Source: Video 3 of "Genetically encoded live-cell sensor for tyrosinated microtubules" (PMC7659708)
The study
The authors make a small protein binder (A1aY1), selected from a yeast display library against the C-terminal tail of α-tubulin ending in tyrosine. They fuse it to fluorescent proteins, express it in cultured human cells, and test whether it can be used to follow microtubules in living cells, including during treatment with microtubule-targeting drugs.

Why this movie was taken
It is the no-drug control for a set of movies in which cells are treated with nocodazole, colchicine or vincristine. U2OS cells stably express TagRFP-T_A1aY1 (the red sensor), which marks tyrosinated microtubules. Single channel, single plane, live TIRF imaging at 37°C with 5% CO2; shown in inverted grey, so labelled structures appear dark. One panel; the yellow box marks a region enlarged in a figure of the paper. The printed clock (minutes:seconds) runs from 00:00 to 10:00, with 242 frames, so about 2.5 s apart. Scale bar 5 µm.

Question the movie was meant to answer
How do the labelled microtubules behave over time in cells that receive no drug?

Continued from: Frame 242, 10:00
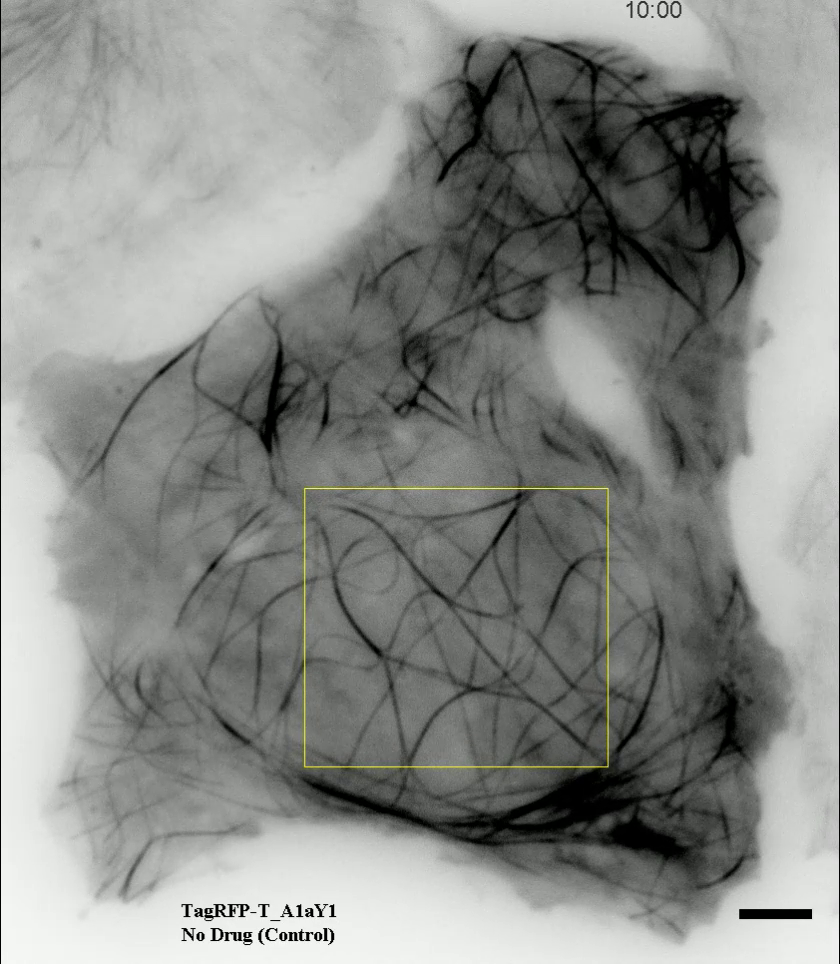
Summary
Microtubules are tubulin polymers that turn over at their ends while motors and the actin cortex bend and move them. TagRFP-T_A1aY1 reports tyrosinated polymer near the coverslip. Throughout the ten minutes, this undrugged U2OS cell kept an extensive network while its members were bent, displaced and rerouted.

In the boxed region, long curved elements, probably stabilised microtubules or bundles, were the most persistent at first: 98% of their strong paths lay within about 0.3 µm of the start at 01:52, against 70% at the lower-left corner. By 10:00 these figures were 66% and 49%, so even the scaffold shifted slowly. The element nearest the gap bent into an S by 04:02, relaxed by 05:20, bent again by 09:12, and had lost much of its middle labelling by 10:00.

Elsewhere, change was quicker. A strand beside the gap extended about 2.5–3 µm within some five seconds near 02:20 and then faded from there. Two strands at the base of the upper lobe became joined by a bar from about 04:30, and this hairpin lasted to the end. A heavy arc in the lobe was nearly continuous by 07:00, then lost its inner half around 08:20–08:35 as a diagonal tract replaced it. Growth, shortening, sliding, bending and movement through the evanescent field probably all contributed.

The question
Without drug, the labelled microtubules persist as a network and rearrange locally, with no visible net depolymerisation. Filaments cover the same share of the boxed region at the start and end (16.5% and 16.8%). By the same measure, coverage in the enlarged region of the companion nocodazole movie falls from 19% to about 10% in ten minutes. Whole-cell signal dims until about 06:40 and then partly recovers, so brightness alone cannot measure polymer mass.

It answers only partly for dynamics. No single microtubule end could be followed securely, so growth rates, shrinkage rates and catastrophes remain unmeasured, and bundles could hide turnover. The movie follows one well-labelled cell, without a sensor-free comparison, so it cannot exclude subtle stabilisation or bundling by the sensor.

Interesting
1. Boxed elements persist for minutes while staying tyrosinated. Long-lived polymer is often detyrosinated, but detyrosinated microtubules were largely absent in U2OS cells in another study (PMC9998657), so this may be usual here. They may still be bundles with hidden turnover, or the sensor might stabilise them. Persistence is fairly certain, its cause is not. Photobleach short segments, use a stable-microtubule marker, and vary sensor level.

2. The boxed element nearest the gap bends, straightens and bends again, suggesting fluctuating compression by motors or cortical flow. I am confident of the bending and unsure of the force. Image actin alongside it, and inhibit myosin II, dynein or kinesin-1 separately. Combined TIRF and confocal imaging would show whether its late fading is lifting or polymer loss.

3. Rearrangements occur at different speeds. The strand beside the gap gains length too fast for growth, so it probably slides or swings into view. The upper-lobe diagonal extends at about 3 µm per minute, which growth could supply, while its heavy labelling suggests zippering or sliding as well. The changes are clear; the mechanisms are uncertain. Photoconverted tubulin would reveal transport, and EB3 comets new growth.

